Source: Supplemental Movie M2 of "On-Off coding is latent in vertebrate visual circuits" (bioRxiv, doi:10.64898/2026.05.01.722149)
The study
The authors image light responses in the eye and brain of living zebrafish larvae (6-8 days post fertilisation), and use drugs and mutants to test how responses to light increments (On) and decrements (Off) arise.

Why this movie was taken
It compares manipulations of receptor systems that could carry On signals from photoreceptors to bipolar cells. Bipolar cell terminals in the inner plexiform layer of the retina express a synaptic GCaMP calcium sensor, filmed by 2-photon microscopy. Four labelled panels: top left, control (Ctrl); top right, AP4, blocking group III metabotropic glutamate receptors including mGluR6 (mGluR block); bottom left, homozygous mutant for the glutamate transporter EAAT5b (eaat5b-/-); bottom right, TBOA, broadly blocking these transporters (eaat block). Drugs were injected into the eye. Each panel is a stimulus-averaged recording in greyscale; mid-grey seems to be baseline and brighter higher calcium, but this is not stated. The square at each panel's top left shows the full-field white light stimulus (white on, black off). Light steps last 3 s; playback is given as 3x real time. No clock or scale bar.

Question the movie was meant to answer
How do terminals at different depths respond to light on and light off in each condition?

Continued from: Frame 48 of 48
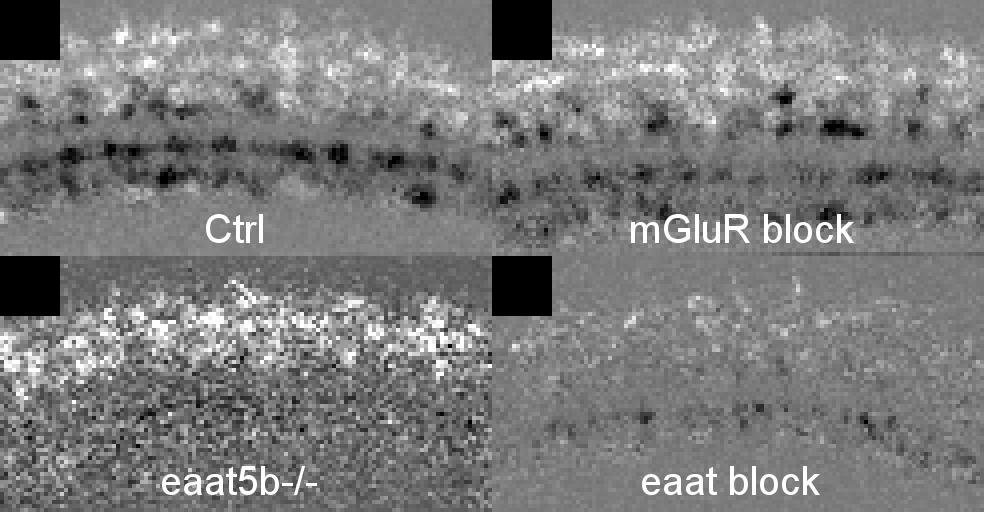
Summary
Cones release glutamate in darkness. Off bipolar cells follow it, while On bipolar cells invert it through mGluR6 or EAAT-gated chloride conductance. The movie shows one averaged light-dark cycle, about 0.125 s per frame since 24 light frames span 3 s.

At frame 1, terminals still largely carry their dark state: Off strata high, control On boutons low. By frame 4 (about 0.4 s), deep On terminals rise in control and under AP4, a row appears earlier under TBOA, and a faint one in the eaat5b mutant. Off terminals lose calcium more slowly, through frames 8-14 (1-1.8 s). On signals then hold in control and under AP4, but under TBOA and in the mutant they peak early and settle near half that peak. Darkness starts at frame 25; polarities reverse by about frame 28 (3.4 s), and slower On strata follow by frame 35 (4.3 s). The mutant's Off terminals reverse strongly and its On stratum weakly. At frame 48, terminals are back in the dark state from which frame 1 departs.

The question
The movie answers this partly. Outer strata respond as Off and deep rows mainly as On, with both types at mid-depth and a few Off-type terminals deepest; frames 14 and 35 show the opposite polarities best. AP4 leaves this arrangement intact, including sustained On responses. The eaat5b mutant keeps strong Off responses and a weak On row, roughly a third of control's relative to its own Off response. TBOA weakens both, with an early-peaking On row. EAAT5b therefore probably carries much On drive, and the rest survives its loss. AP4 is an mGluR6 agonist, so it blocks by holding the receptor active (PMC4848346), and neither drug's action is verified here. Earlier work used it to block On transmission in zebrafish (PMC4848346), and mGluR6b mutants lose most of the electroretinogram's On wave (PMC11536201), so this movie's AP4 result needs reconciling with both. Mid-grey behaves as each terminal's cycle average, so "below baseline" in darkness need not mean active inhibition. One averaged field per condition gives no variability.

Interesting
1. The mutant's On signal is small but present: the same stratum rises at light onset, drops at light off and stays low in darkness. I am confident of it along the whole row, not bouton by bouton. mGluR6, or EAAT7 on the same dendrites (PMC11288666), could carry it. Test with AP4 and TBOA in the mutants, and with eaat5b/eaat7 double mutants.

2. The On row peaks early and then loses about half its elevation both under TBOA and in the mutant, whereas control and AP4 rows hold. EAATs may sustain On drive while another input, perhaps mGluR6, starts it; amacrine feedback or, under TBOA, accumulated glutamate could also truncate it. I am confident of the fade under TBOA, less so in the noisy mutant, and not of the mechanism. Test with inhibitory receptor blockers, and with glutamate imaging at cone terminals.

3. Inner Off terminals in the mutant fall about 0.2 s later than control's in light and recover late in darkness (frames 14-20, 35-41). Slower cone output is one explanation. Slow clearance fits poorly with the faster On onset in these mutants (PMC11288666), and lost On-driven crossover inhibition should make Off terminals less sustained, not slower (PMC4848346). Moderate confidence, because noise and scaling differ. Test by fitting kinetics across many fish, imaging cone calcium and glutamate, and restoring EAAT5b in On bipolar cells alone.

